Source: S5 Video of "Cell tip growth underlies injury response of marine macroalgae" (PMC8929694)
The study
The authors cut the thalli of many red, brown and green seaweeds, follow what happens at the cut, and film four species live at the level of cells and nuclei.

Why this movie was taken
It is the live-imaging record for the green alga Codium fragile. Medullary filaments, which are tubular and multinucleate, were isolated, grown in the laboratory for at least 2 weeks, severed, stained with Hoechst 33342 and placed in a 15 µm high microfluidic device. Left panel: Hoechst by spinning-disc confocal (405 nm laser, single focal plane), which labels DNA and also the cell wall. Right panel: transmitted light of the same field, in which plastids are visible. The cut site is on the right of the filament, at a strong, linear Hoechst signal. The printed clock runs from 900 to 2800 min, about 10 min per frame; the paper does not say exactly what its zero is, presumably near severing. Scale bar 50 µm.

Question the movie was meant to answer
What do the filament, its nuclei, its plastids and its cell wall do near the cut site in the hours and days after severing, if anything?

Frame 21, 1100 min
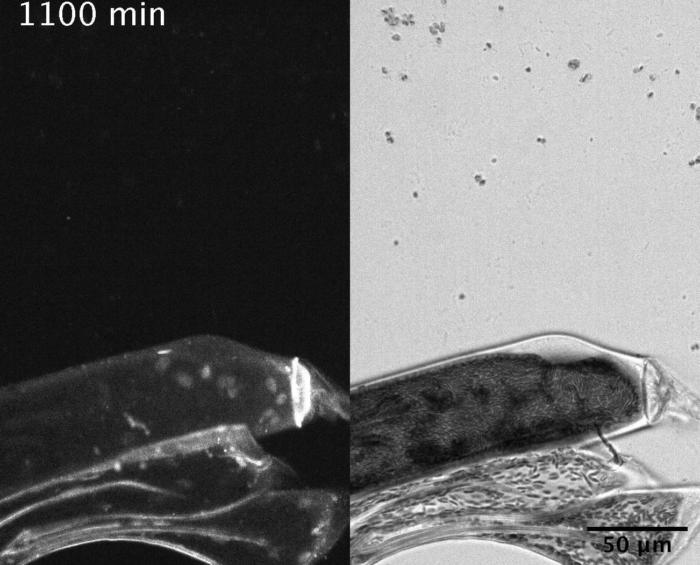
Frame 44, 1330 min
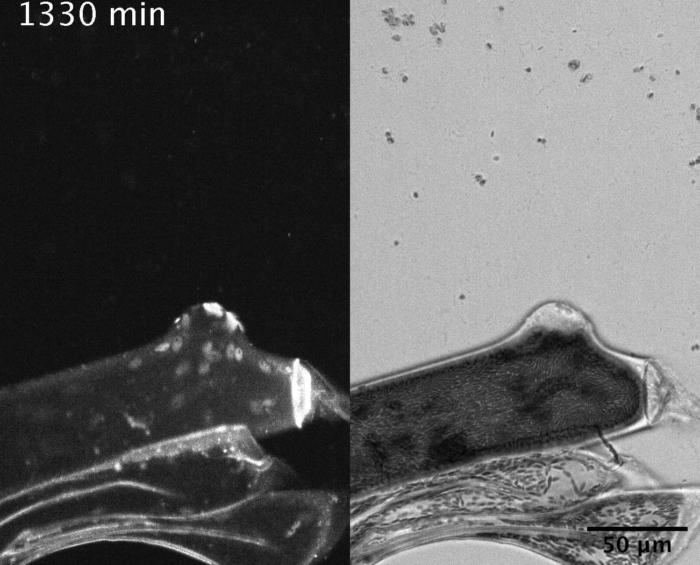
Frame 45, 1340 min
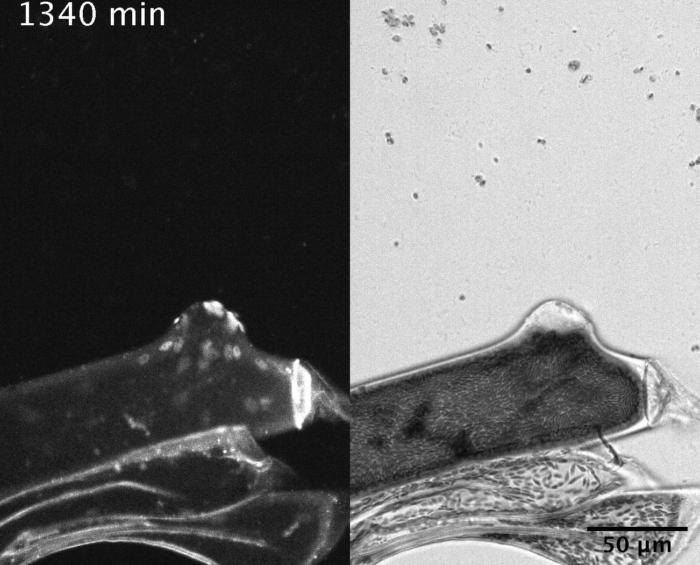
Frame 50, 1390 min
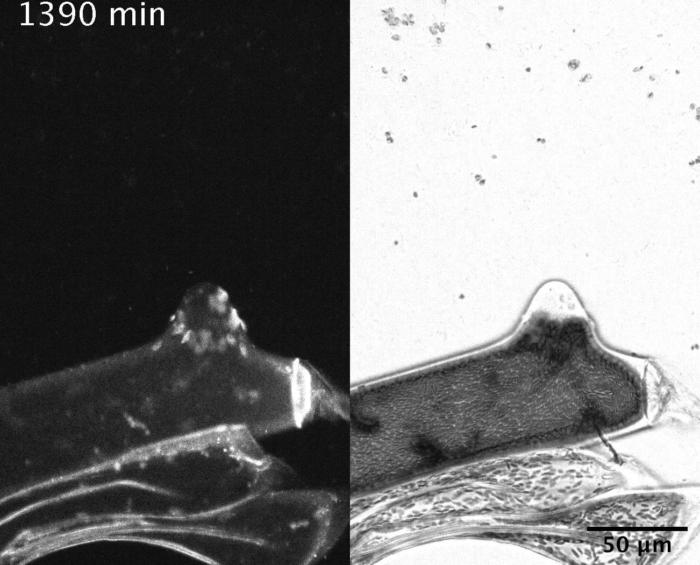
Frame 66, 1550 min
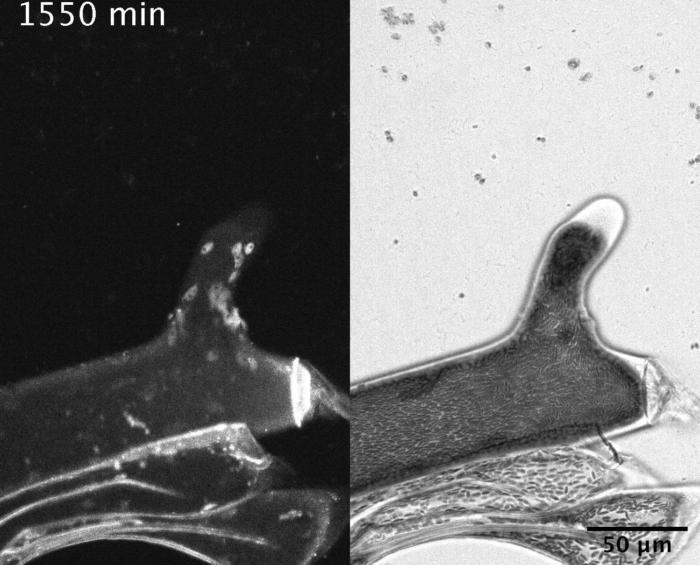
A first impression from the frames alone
Two-stage emergence: the new tip may break through an older wall layer and leave a torn, Hoechst-bright collar at its neck. The dome first creeps forward at about 0.07 µm/min (1100-1330 min) while Hoechst-bright patches appear across its surface. After about 1350 min advance speeds up several-fold. The apex turns dim, and the patches stay behind as flank spots and a fixed patch within the neck outline for the rest of the movie. Transmitted light shows small lumps on the neck wall, clearest on the cut side, from about 1380-1440 min on. If old wall were simply being stretched, the patches should spread or move with the tip. A dim tip leaving a fixed collar fits a fresh inner wall pushing through a yielding outer one, so rupture could be the rate-limiting step. Rupture itself is inferred: no tear is resolved.

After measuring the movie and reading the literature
Bright wall patches left beneath a new branch
In the one filmed side bud of a cut Codium filament, strongly dye-binding patches appear suddenly on the slowly rising tip, move apart as the bud expands, and then stay fixed at the neck for at least 18 hours while a dim new tip grows away faster; whether an old wall layer tore is untested.

The tests that would decide the first reader's tear hypothesis (wall sections, two wall dyes, washed dye, repeat filaments) cannot be run on this movie. Available measurements confirm the growth pattern and fixed patches in 1 of 1 Codium side bud, but do not show rupture.

A severed Codium filament regrows by pushing a bud through its side. Relative to the flank, the apex advances about 0.04-0.05 µm/min until frame 40 and 0.13 in frames 43-47; the tip later travels at 0.4 µm/min. The rise is gradual. An apparent jump at frames 25-26 is mostly movement of the whole filament.

The striking event comes at about 1160 min. In one frame interval a saturated Hoechst spot appears at the apex while nearby nuclei and overall signal stay steady, and the transmitted-light rim is interrupted there. The bright area enlarges for about an hour. Old flank wall is dim, so stainable material was newly deposited or uncovered; which is unknown.

A left patch appears at frame 29 already separate from the apical one. The gap widens slowly, then rapidly with tip speed; the dark line on the right hardly opens until frame 48. That argues against watching a single cap rip open. Separation also precedes acceleration by about 100 min, and gap and speed are geometrically linked, so rupture as the rate-limiting step is poorly supported.

The apical patch rises with the bud until about frame 50, then stops while a dim tip continues. Over frames 80-191 it stays within 0.5 px, with interior correlation 0.92-0.97; a branch-shaft crop with moving nuclei gives -0.04 to 0.53. All three patch groups persist. The right one coincides, by eye, with a lump and spur on the neck. Wall association is therefore a strong inference; surface epibionts were not excluded.

A collar left behind does not require a tear: tip growth moves any mark to the flank and strands it. The dark line, interrupted rim and spur still permit a breached outer layer.

The four other movies, from three species, show no side bud and cannot test repetition. The paper describes protrusion followed by tip growth and pictures the bright cap in Fig 5C without comment. The nearest independent study opened, on Aspergillus, describes secretory patches before branch growth, not a stranded collar. What remains new is the sudden appearance and stranding of these patches in one filament; its cause is open.

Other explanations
1. An outer wall layer breaches at the apex and exposes a stain-accessible inner layer or plug-like material, at any stage (about 25%, including rival 2). For: one-frame onset, rim interruption, dark line, spur; the healed cut face is also saturated. Against: no tear resolved; no drift-corrected jump at onset; left patch appears separately; free dye in the medium is unknown.

2. Rupture as the rate-limiting step (about 5-8%, within rival 1). For: the left gap widens as the tip speeds up. Against: the left patch is separate from frame 29, about 100 min before acceleration; the right gap hardly opens until frame 48; acceleration is gradual; gap width and tip speed are linked by geometry. The first reader's own refutation, acceleration before separation, did not occur.

3. Epibionts or mucilage on the surface (about 10%). For: Hoechst labels bacterial DNA; some small spots sit at or outside the outline; onset is sudden. Against: the cap conforms to the dome; no swimming or outgrowth seen. Not tested.

4. Nuclei against the wall (about 3-5%). For: nuclei crowd there at frames 54-65. Against: patches stay within 0.5 px for frames 80-191 while shaft nuclei decorrelate; no nucleolar hole; brighter than nuclei early on.

5. Focus, bleaching, lamp or saturation artefact (below 5%). The transmitted-light step at frames 44-45 is 17 frames after onset; neighbouring signal is steady. Saturation and later fading prevent intensity comparison.

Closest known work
Nearest: PMC8929694 (opened), the same movie. Same: protrusion then tip growth, bright cap pictured. New here: measured speeds, one-frame onset, motion then fixation of the patches, and comparison with nuclei.

PMC9882835 (opened, passages): Aspergillus nidulans lateral branching with vesicle patches, wall thickness and speed measured together. Same: apical secretion patch before rapid growth, without invoking rupture. Differs: fungus; no stain-bright cap or stranded collar in the passages read.

PMC7550628 (opened, passages): Codium wall is mannan-based with sulfated polysaccharides; nothing on branch emergence in the passages read.

PMC3252328 (opened, passages): Bryopsis wounding and associated bacteria; relevant to repair and epibiont rivals.

PMC4408836 (opened, passages): siphonous architecture; nothing on wall breach in the passages read.

PMC8262946 (abstract only): hyphal tips rupturing in narrow channels; a different failure.

Nine searches found no equivalent. They match open-access titles and abstracts only; older algal microscopy was not reachable.

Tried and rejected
Raw tip tracking was fooled by debris and faint contrast; its early speeds were discarded. The apparent frame 25-27 pop disappeared when the flank was used as reference. Seeded centroids merged adjacent patches and picked up nuclei at frames 54-65, so separation was read from the arc kymograph. Kymograph speeds after frame 58 suffer edge smoothing and were not used. My earlier statement that one continuous cap splits was too strong: the left patch appeared separately at frame 29. Unfiltered neck correlations (0.88-0.93) could reflect the outline and were replaced by high-pass interior crops with a shaft control. Frame-60 correlation with later frames is lower (0.69-0.82) because nuclei overlay the patch. Patch centroid drifted up to about 5 px; registration gives at most 0.5 px, so that drift was mostly nuclei nearby (inference).

